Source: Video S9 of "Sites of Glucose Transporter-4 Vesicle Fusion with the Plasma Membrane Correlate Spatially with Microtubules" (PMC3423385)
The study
The authors use live-cell TIRF microscopy of cultured mouse 3T3-L1 adipocytes to examine how microtubules near the plasma membrane are arranged and move, and how they relate to insulin-stimulated trafficking of vesicles carrying the glucose transporter GLUT4.

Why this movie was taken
It is a drug test of whether microtubule polymerization contributes to the shapes and movements of microtubules at the cell surface. One adipocyte expresses mCherry-tubulin, which labels microtubules (shown in greyscale, single panel). TIRF lights only a thin layer next to the coverslip, so a microtubule can appear or vanish by moving in depth as well as by growing or shortening. Nocodazole, a drug that interferes with tubulin polymerization, is added at a low dose (2 µM) at t = 0. The printed clock is in minutes, running from -5.00 (before the drug) to 18.31; one frame per 20 s, 71 frames. Scale bar 10 µm. The caption does not mention insulin; whether it was present is unsure.

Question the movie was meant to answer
What happens to the number, shape and movement of microtubules at the cell surface before and after low-dose nocodazole, and when?

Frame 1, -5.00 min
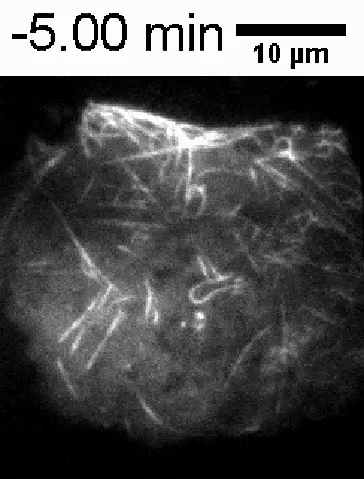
This adipocyte keeps part of its microtubule network pressed against the plasma membrane, where in fat cells microtubules can serve as tracks that kinesin and dynein use to move GLUT4 vesicles. Each microtubule is a polymer of αβ-tubulin that normally switches between growth and shortening at its ends, exchanging subunits with a soluble pool. Nocodazole binds free tubulin and hinders its addition, so the low dose due in five minutes will test how far the shapes and movements here depend on polymerization rather than on motors pushing and bending existing polymer.

Before the drug, the cell holds abundant surface polymer, unevenly distributed. Microtubules crowd into a dense, probably bundled meshwork along one concave margin, while elsewhere mCherry-tubulin marks sparser, mostly straight segments several micrometres long. Many of these probably continue deeper into the cell, beyond the TIRF layer, so their visible ends need not be true ends. A few microtubules bend sharply, including a hairpin near the cell centre and a hook below the dense margin. Microtubules are stiff, so such curves suggest compression from motors or from growth against an obstacle, which one frame cannot separate. The diffuse haze probably includes unpolymerized tubulin.

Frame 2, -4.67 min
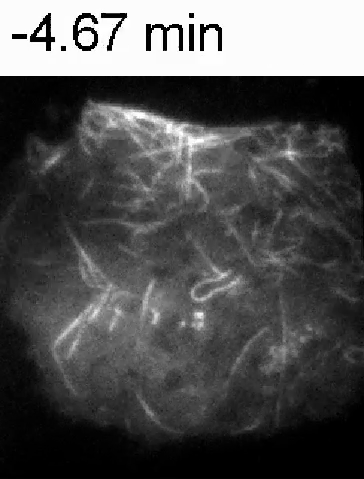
Without any drug, this adipocyte remodels much of its surface microtubule array within 20 seconds. The hook below the dense margin has opened into a straighter oblique arm, as a stiff polymer would if compression eased, although replacement by another microtubule is possible. In the lower-left group, two previously separate segments now join at a sharp bend, probably because a microtubule was pushed or its hidden middle came into the TIRF layer. Nearby, most of a straight segment about 6 µm long has vanished. Rapid shortening could do this, but so could lifting off the membrane. Near the lower edge, one microtubule's visible part lengthens by roughly 2 µm, a rate compatible with plus-end growth but also with descent into view.

The central hairpin barely moves, so some strongly curved polymer is held in place, perhaps by crosslinks or membrane attachment. The dense margin is dimmer, but it keeps its layout. This pre-drug turnover is the baseline nocodazole must be judged against.

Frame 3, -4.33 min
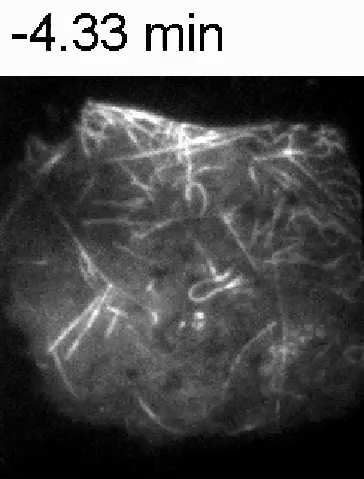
Still without drug, the surface array keeps bending, and some of that bending reverses within tens of seconds. The hook that had opened below the dense margin is curved again, its arm now arching away from the neighbouring straight microtubule and back down. Repeated loading and release, by motors or by growth against an obstacle, could do this, so the earlier straightening was not a lasting release.

Just under the margin, a cross-running microtubule that had faded to a short segment is long and nearly straight again, reaching about as far into the cell as it did 40 s ago. A dip out of the TIRF layer and back explains this better than shortening and regrowth to the same point. Conversely, most of a gently curved segment beside the lower-left group is lost, through shortening or lifting.

In that group, the kinked microtubule's bend shifts slightly outward while its arms stay straight, favouring pushing or sliding of existing polymer. The central hairpin again persists with only slight reshaping.

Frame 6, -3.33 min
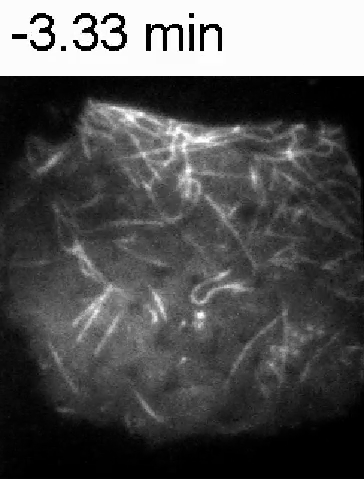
Still without drug, the cell is both moving its surface microtubules and apparently lengthening some of them. The diagonal microtubule between the hook and the central hairpin extends toward the dense margin, its near-margin end advancing in successive steps while its other visible end stays nearly put. That favours tubulin addition over sliding of the whole polymer, although progressive descent into the TIRF layer could look similar.

The hook below the margin instead tightens: its broad arch draws in until a small loop sits beside the straight microtubule. Continued motor force or end-on compression could do this, though overlapping polymers may contribute.

In the lower-left group, the kinked microtubule stays joined for most of the interval, then loses visible polymer at and inside its bend, leaving its outer arm separate. Breakage followed by shortening is possible, but so is lifting of the bend. The hairpin keeps its rounded end while its arms spread, so even this persistent structure is only partly restrained.

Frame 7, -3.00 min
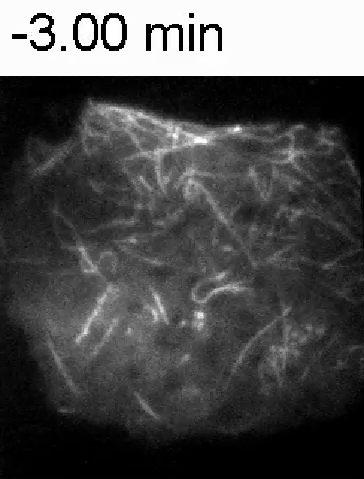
Still without drug, the cell rebuilds the array just inside the dense margin within 20 seconds, with gains and losses side by side. The diagonal microtubule's near-margin end advances again, now curving into the site of the tightened loop, while its far end stays put. This further advance supports growth, though the new curved tip may be a neighbouring polymer that overlaps it. The loop itself has faded to a diffuse patch and the straight microtubule beside it is mostly lost, so that tightly bent shape was short-lived at the surface.

Close by, a downward-pointing segment appears beneath a brightened cross-running microtubule, while the long horizontal one below breaks into dim pieces. Patchy loss along its length suggests lifting out of the TIRF layer more than end shortening. In the lower-left group, an arm of the fan disappears and a small ring appears above it, probably a microtubule buckled or coiled by motor force. The central hairpin persists.

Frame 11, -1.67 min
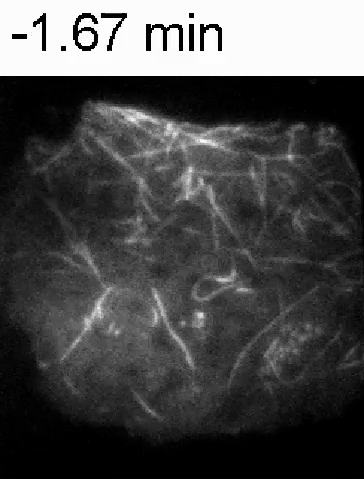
Still without drug, the cell now gives its clearest sign of microtubule growth. Beside the central hairpin, a microtubule more than doubles its visible length while its upper end stays nearly fixed. Its lower tip advances steadily for about 40 s, then slows sharply, and its shaft has acquired a bend by the end. Plus-end polymerization that met resistance would explain this sequence, though depth changes could contribute.

In the lower-left group, the outer arm also lengthens outward and rejoins the inner arm at their bend, while the small ring is lost within 20 s, so that coil was short-lived at the surface. A long microtubule comes into view running inward from the left end of the dense margin, assembled from stretches too patchy to credit to tip growth alone.

The diagonal microtubule has stopped advancing toward the margin. The hairpin keeps its rounded end but its arms now converge and kink at their outer ends, so force probably acts on the arms while the turn stays held.

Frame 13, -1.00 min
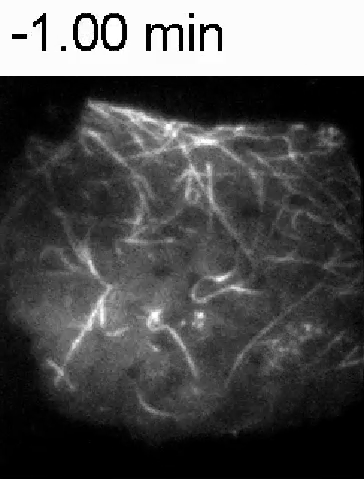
Still without drug, the cell bends and coils a microtubule that it had apparently just grown. Beside the central hairpin, the upper half of that microtubule first separates from view as short curved pieces while the lower half's inner end hooks over. Within another 20 s the pieces become a compact bright ring joined to the bowed lower arm. The outer tip stays nearly put or advances slightly, so compression or motor-driven sliding of existing polymer explains this better than shortening alone. Breakage, or a hidden middle dipping out of the TIRF layer, could account for the temporary gap.

Near the lower edge, a straight microtubule bows into an arc that lengthens along the cell boundary, as expected if a growing tip is deflected there, though motor force could also bend it. A small loop is again visible under the dense margin, and the neighbouring diagonal's near-margin end now turns and extends toward the margin, so its pause was temporary. The hairpin's turn still holds. Sharper contrast across the cell makes new faint segments weak evidence for added polymer.

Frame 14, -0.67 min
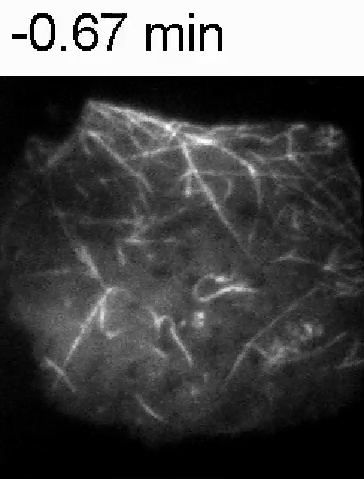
Still without drug, the cell undoes the coil beside the central hairpin within 20 seconds, as stiff polymer would if a compressive force eased. The compact ring has opened into a shallow zigzag still joined to the lower arm. That arm is straighter and its outer tip has drawn back by roughly 1-2 µm, so some end shortening, sliding or lifting probably accompanied the release. The arc near the lower edge likewise loses its far, deflected part and straightens, consistent with a growing tip switching to shortening, though lifting is possible.

Under the dense margin, the diagonal microtubule now forms an almost straight line into the margin, probably by further growth or by joining a neighbour's path. The small loop and upright microtubule beside it are lost, and a nearby curved track brightens along its length, favouring movement toward the membrane. In the lower-left group, the short arm now connects to a hook at its end. The hairpin's turn holds while its arms draw closer.

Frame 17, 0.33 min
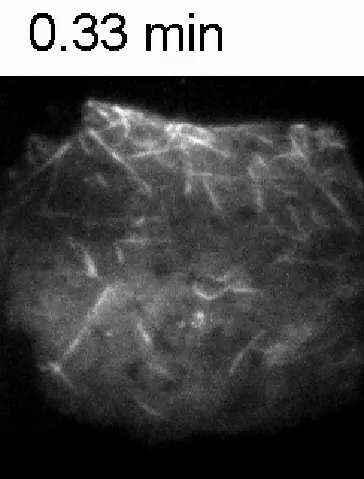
Nocodazole has been in the bath for at most about 20 seconds, and the adipocyte's visible interior polymer has dropped sharply: total traced length away from the margin falls from about 100 to under 60 µm in one step, below anything seen before the drug, while the margin loses only about 15%. Sequestering free tubulin would let shortening ends go without rescue. However, this frame is also softer, so a focus shift as drug was added must explain some of the drop.

Some losses clearly came earlier: the diagonal microtubule lost its near-margin end, and the coil's remains broke into short pieces, before t = 0. After addition, the diagonal's inner half disappears too, leaving a short stub, and a curved track near it and a wavy microtubule seen only at t = 0 are largely lost.

The central hairpin, whose arms had become nearly parallel, is now a faint, broken wavy line. The outer arm in the lower-left group stays put, and straight segments along the cell's left and right flanks look longer or newly visible, so the loss is selective.

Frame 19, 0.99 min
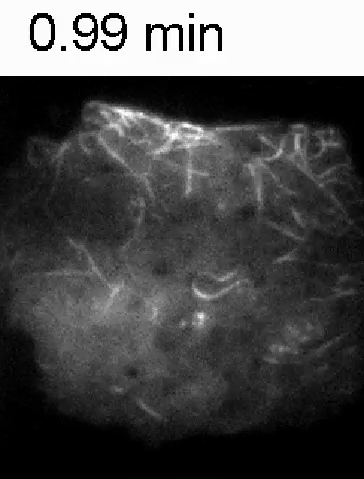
Within a minute of nocodazole, the adipocyte has lost about half the visible microtubule length in its interior while keeping its dense margin. The margin and central hairpin are sharp again and the margin is back to its pre-drug level, so the softness of the previous frame was focus and the hairpin had not broken up. The interior does not recover with it, staying near 55 µm of polymer against 83-120 µm before the drug. A drop this large, this selective and this well timed is probably the drug's first effect: sequestered tubulin leaving shortening ends without regrowth.

In the lower-left group, the long outer arm goes from about 7.7 to 3.6 µm within 20 seconds. It disappears from the outer end, while its inner end stays connected at the bend, then shortens further, as a depolymerizing end would. Several lower segments, the diagonal's stub and much of the left-flank track also disappear.

Other polymer still moves: the long microtubule descending from the margin's left end becomes kinked, with a curved strand appearing beneath it, and bent segments emerge on the right flank. Motors acting on existing polymer probably contribute, although residual growth and depth changes remain possible.

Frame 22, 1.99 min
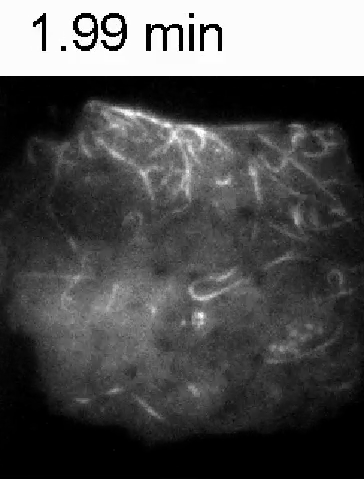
Two minutes into nocodazole, the adipocyte still bends and rearranges its surface microtubules vigorously, although its interior polymer stays at about half the pre-drug level and the margin has begun to thin, by roughly a fifth. The drug has probably limited polymer before it limits motion, because motors can keep deforming microtubules that no longer grow. Inside the dense margin, an upright microtubule gains a loop beside it that turns angular, then breaks into short pieces. Above it, the compact knot spreads into descending strands and an arc, as bundled polymer might when pulled apart. The curved strand to its left loses its lower tail while its top curls into a hook, combining possible shortening with buckling.

In the lower-left group, the long inner arm straightens, then is lost within 20 seconds, leaving hooked and short segments. Yet the left-flank track returns along much of its length within 20 seconds, so its earlier disappearance was probably lifting rather than drug-induced disassembly. New curved segments also surface on the right flank, and the hairpin's turn still holds.

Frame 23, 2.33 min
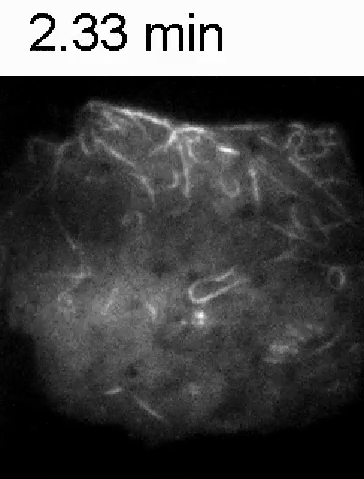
A little over two minutes into nocodazole, the adipocyte still bends, coils and releases its surface microtubules within 20 seconds, so the drug has not yet stopped this motion. Motors acting on existing polymer probably account for much of it, though residual growth is not excluded. On the right flank, an open hook closes into a small ring, and near the upper right corner bent strands also form a loop. Conversely, the microtubule descending from the margin's left end relaxes from a sharp kink into a smooth arc, as stiff polymer would when compression eases.

Under the dense margin, one arc is lost, while a J-shaped hook, a U-shaped strand and a bright short rod appear. The rod could be the short piece previously lying deeper in the cell, carried toward the margin, but 20-second sampling cannot prove this.

Losses continue in the left-flank horizontal track and the lower-right curved track, by shortening or lifting. The dense margin and the hairpin's turn persist, so any depolymerization remains selective.

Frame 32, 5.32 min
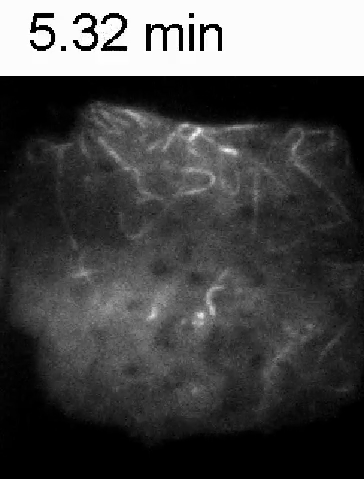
Between two and five minutes of nocodazole, the adipocyte's loss of surface polymer spreads to the margin, while the remaining microtubules keep bending. The dense margin, spared when the interior first thinned, loses about another third of its visible length and levels off near half its pre-drug amount by about 4 min, and its left part now resolves into separate splayed strands. The interior halves again, to about a quarter: short segments at the lower edge and in the lower-left group fade, and many right-flank strands go. Tubulin sequestration, leaving shortening ends unrescued, probably explains this broad decline, though softer focus, bleaching and lifting may add to it.

The central hairpin finally fails: intact at 2.99 min, its rounded turn collapses within 20 seconds, the arms fold into a V with a small loop, and one shorter hook remains. Loss of an anchor, or breakage followed by shortening, could do this.

Motor force probably still deforms surviving polymer. The microtubule descending from the margin's left end hooks over, then buckles into a zigzag, while a new U-shaped bend appears beside it. The short bright rod stays put, as if anchored or stabilized, and the long left-flank track persists, so loss remains uneven.

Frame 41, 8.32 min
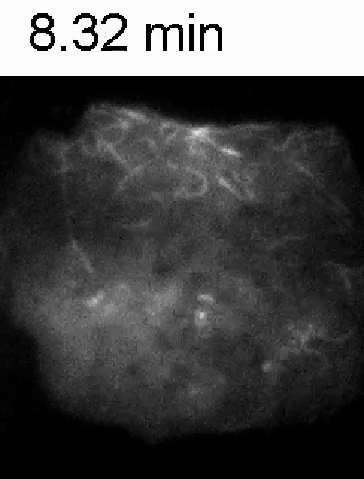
Between five and eight minutes of nocodazole, the adipocyte shows little further net loss: the margin stays near half and the interior near a quarter of their pre-drug polymer, so the fast phase of depolymerization is over. Individual remnants still go. The hairpin's leftover hook straightens, tilts and shrinks to a short fragment, as expected if exposed ends shorten without rescue, though its hidden part could be lifting. The zigzag descending from the margin's left end loses its lower half within 20 seconds, briefly leaving a detached rod, which suggests breakage or a dip out of the TIRF layer.

Bending has not stopped. A curved strand on the right-flank side of the U-shaped bend opens into a long loop by 7.65 min, joined to the upright microtubule beside it, and then only oblique pieces stay clear. Motors deforming existing polymer probably explain this better than new growth. On the U-bend's other side, an oblique strand appears and stays. The U-bend and the short bright rod hold their places, so some polymer is probably anchored or more stable.

The final step softens the whole cell, so focus may exaggerate the latest losses, including the lower-right tail.

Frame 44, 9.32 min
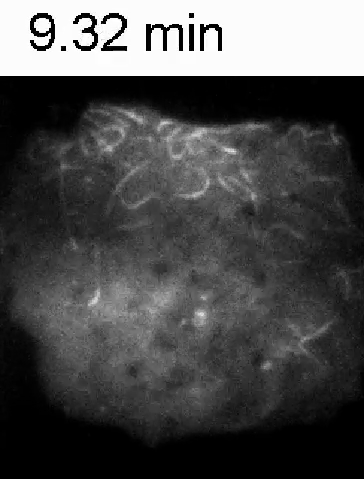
Eight to nine minutes into nocodazole, the adipocyte still bends and coils its remaining surface microtubules, mostly near the margin, with no clear net loss over this minute. Because the drug should be restricting regrowth, motor force on existing polymer probably drives much of this, though residual growth is not excluded. The straight strand descending from the margin's left end persists until 8.99 min, then is lost within 20 seconds as a ring beside its upper end becomes distinct. It may have folded into the ring, shortened or lifted away. A tight U-shaped loop also appears under the middle of the margin.

To the left of the older U-bend, the oblique strand gains a rounded turn and a lower arm within the final 20 seconds, making a long, narrow loop. Polymer entering the TIRF layer or being folded over would do this faster than growth. The loop on the U-bend's other side shows only its two arms. On the lower right, a curled strand gives way to straighter crossing segments, as released polymer might.

Near the cell centre, a short fragment, probably the hairpin's remnant, fades almost completely, consistent with unrescued shortening or lifting. The short bright rod remains in place.

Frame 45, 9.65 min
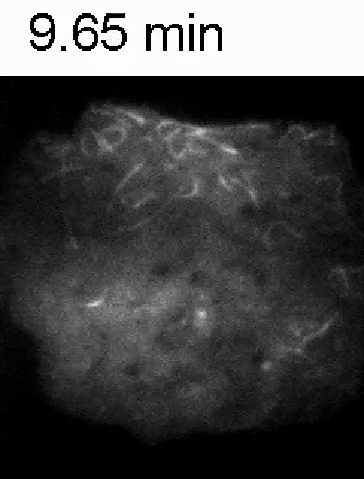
Nocodazole has not stopped the adipocyte bending and repositioning its microtubules, and total visible polymer is unchanged over these 20 seconds. Beside the long loop, the broad curved microtubule, probably the older U-bend, loses about half its visible length, and its remaining hook sits closer to the loop in a tighter curve. Lifting or shortening would explain the loss but not the displacement, so motor force on existing polymer probably contributes. The long loop loses its connecting turn, leaving a straight arm and a separate lower piece. Breakage is possible, but so is lifting of the turn, and slightly softer focus may exaggerate the gap.

In the lower-left group, the short bright segment swings by roughly 40 degrees, from steep to nearly level, with little loss, favouring rotation of existing polymer. The short rod near the margin keeps its place and nearly its angle, so it still looks held while its neighbours move. On the lower right, one of the crossing segments fades, leaving mainly an oblique strand.

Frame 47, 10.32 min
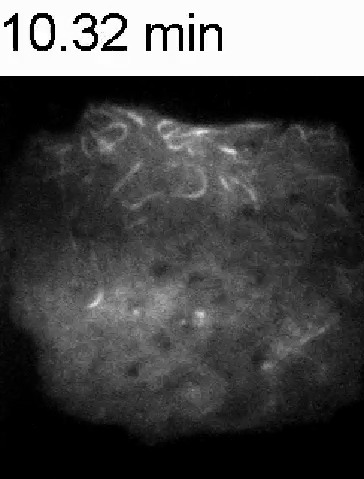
Ten minutes into nocodazole, the adipocyte still bends and swings its surviving microtubules, and several become more visible, so this interval shows no clear net loss. Under the margin, the tight hook opens within 20 seconds into a broader bend with a longer lower arm, then rounds into a smooth U. Recovery this fast under the drug favours hidden polymer re-entering the TIRF layer and relaxing over regrowth, so the hook had probably been the visible part of a longer, partly lifted microtubule. The detached lower piece beside it also extends toward this U, and the two may be parts of one long microtubule that dips between them.

In the lower-left group, the short bright segment swings back from nearly level to steep within 20 seconds with little change in length. This supports motor force or surrounding flow turning existing polymer. On the lower right, the oblique strand straightens and reaches farther inward, by sliding or descent. Losses remain selective: a faint right-flank arc goes first, then a hooked strand below it.

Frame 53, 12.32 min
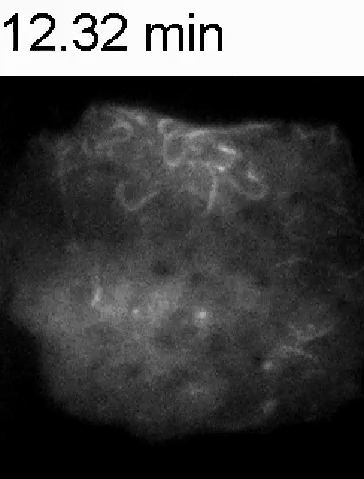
Ten to twelve minutes into nocodazole, the adipocyte's surviving microtubules are still long, flexible and under force, with no clear net loss over these two minutes. Under the margin, the detached lower piece links to the oblique strand in a broad bend. By 11.98 min a faint bridge also joins it to the rounded U, supporting my guess that they are parts of one long microtubule dipping through the TIRF layer.

Within the next 20 seconds the U disappears and a nearly straight, inward-pointing segment stands in its place, while the left bend stays. A bent polymer freed by breakage or loss of an anchor would straighten like this, though another microtubule could have surfaced.

Nearby, two strands join into a narrow loop, and a loop from the marginal knot lengthens inward over about a minute. Motors pushing slack polymer probably explain this better than growth under the drug. On the lower right, the straight strand gives way to crossing, bent pieces. The last frame's softer focus makes its dimming weak evidence for depolymerization.

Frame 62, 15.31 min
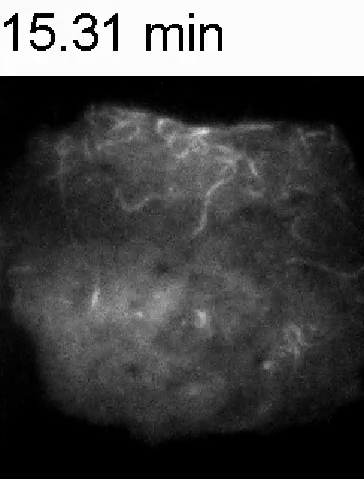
Twelve to fifteen minutes into nocodazole, the adipocyte still buckles and releases long surface microtubules, without clear net loss. Under the margin, the straight inward-pointing microtubule folds into a zigzag by 12.98 min and a bright S-shape by 13.32 min, as its visible contour rises from about 4 to 9 µm. It then opens into a long, gentle curve by 14.31 min that largely holds afterwards, with the contour still near 8 µm. Opening without a clear change in length is existing polymer changing shape, probably as motors draw the bends out. The earlier gain is probably slack sliding in or surfacing from deeper in the cell, though some growth cannot be excluded. The short bright rod, fixed in place until about 13.65 min, is then no longer distinct from this curve's outer end.

The loop from the marginal knot narrows into a closed oval, then is lost between 14.31 and 14.98 min, and a wavy strand later lies there, as a loop pulled open might leave. The bend to its left keeps its turn while its arm moves, suggesting a local anchor. On the right flank, short pieces give way to a long, wavy microtubule, probably by descent toward the membrane. On the lower right, crossing pieces become a compact tangle within the final 20 seconds.

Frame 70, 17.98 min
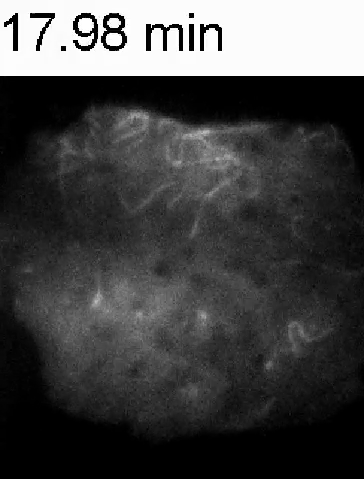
Fifteen to eighteen minutes into nocodazole, the adipocyte still folds and releases its surviving microtubules, so continued growth is probably not needed for much of their motion. Near the margin's left end, indistinct strands give way to a rounded hairpin by about 16.3 min that then largely holds, as if motors had fed slack polymer into a turn that became restrained. The wavy strand at the marginal knot keeps an S-like course for about two minutes, then squares into a broader U within the last 20 seconds.

To its left, the bend keeps its turn while its wavy arm pulls straight, strengthening the case for a local anchor and tension. On the lower right, the tangle resolves into a tight arch whose outer arm finally swings outward, probably releasing stored bending.

Losses are selective: the long right-flank microtubule fades piecemeal, and the long curve under the margin ends with a gap. Shortening or breakage could contribute, but lifting from the TIRF layer and bleaching remain possible.

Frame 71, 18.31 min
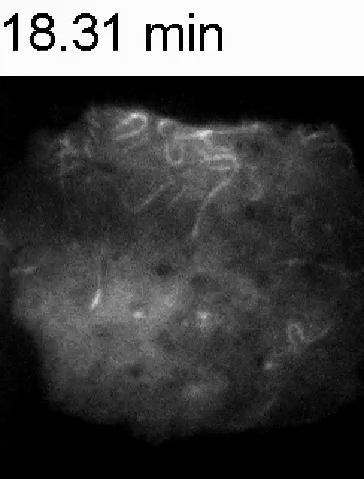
At just over 18 minutes in nocodazole, the adipocyte still reshapes the few long microtubules left at its surface. At the marginal knot, the broad, squared U gives way within 20 seconds to a narrower, rounded one, probably as motors redistribute slack polymer, although sharper focus may separate it better from neighbouring strands. The long curve under the margin is continuous again, so its gap was a dip out of the TIRF layer or blur, not the shortening or breakage I allowed for. The bend to its left loses most of its far arm from view, while its straight arm stays, by lifting or shortening. The hairpin and the lower-right arch hold their shapes, as if restrained.

Overall, surface polymer is much sparser than before the drug: roughly half remains at the margin and a quarter or less in the interior. The interior lost about half within the first minute, the margin thinned between about one and four minutes, and little more went after about five, yet bending continues. Depolymerization and motion therefore separate in time, favouring motor force for much of the movement, though residual growth is not excluded.

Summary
The adipocyte keeps part of its microtubule network against the plasma membrane, where tubulin exchange changes polymer length while motors and end-on growth can bend it. Before nocodazole (-5.00 to 0 min), surface polymer was abundant, with a dense margin and many long, mostly straight microtubules. The array remodelled within 20-second steps: one microtubule beside the central hairpin lengthened from about 3.6 to 8.3 µm by -1.67 min, then coiled and uncoiled by -0.67 min. Loss began almost at once after the drug. By 0.67-1 min, with focus restored, the interior had about half its pre-drug polymer while the margin was intact. The margin then thinned between about 1 and 4 min, to about half, and the hairpin, intact at 2.99 min, collapsed. The interior fell to about a quarter by 5 min. From then to 18.31 min the survivors, mostly near the margin, kept folding, swinging and straightening, with little further clear net loss. Blocked regrowth probably explains the decline, and motors acting on existing polymer probably drive much of the persistent motion.

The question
The movie answers this partly. Number: surface microtubules fall markedly in two steps, the interior first (compare 0 with 0.99 min), then the margin (compare 0.99 with 4.32 min), and level off after about 5 min. The interior step is larger than any lasting pre-drug fluctuation, and focus had recovered by 0.67 min. Shape: many long, straight microtubules give way to fewer loops, hooks and short pieces, although strong curves existed before the drug and some long microtubules remain at 18.31 min. Movement: bending and repositioning continue throughout, notably at 9.65-10.32 and 12-15 min, when one microtubule opened from an S to a gentle curve at a nearly constant visible length of about 8 µm. Sustained tip advance like that before -1.67 min is not clearly seen later. Polymerization therefore seems to maintain the array more than its bending. One cell, no vehicle control, bleaching, a gradual softening that could exaggerate late losses, and hidden depth limit the conclusion.

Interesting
First, microtubules near the margin are lost later and less completely than interior ones. Bundling, stabilizing modifications or membrane attachment could protect them, but crowding could also hide early losses, because several overlapping microtubules must go before a line disappears. I am fairly sure of the pattern but not the cause; staining for acetylated or detyrosinated tubulin after nocodazole would test stabilization.

Second, some turns stay fixed while their arms move: the central hairpin until about 3 min and the bend under the margin after 12 min. This suggests local anchors with force on the arms. In LLC-PK1 epithelial cells, dynein-dependent transport of polymer toward transient pinning points bends microtubules, and the bends relax on release, but those points typically last under a minute (PMC4790857), whereas these turns hold for several. My confidence is moderate. Imaging with cortical linkers such as CLASP or LL5β, plus dynein or kinesin inhibition or laser cutting of an arm, would separate anchoring from pulling.

Third, a compact bright spot beside the hairpin persists from -5.00 to 18.31 min, outlasting nearby filaments. It could be a tubulin aggregate, stable short polymer or a nucleating site. I am sure it persists but unsure of its identity; co-imaging γ-tubulin, photobleaching and drug washout would help.

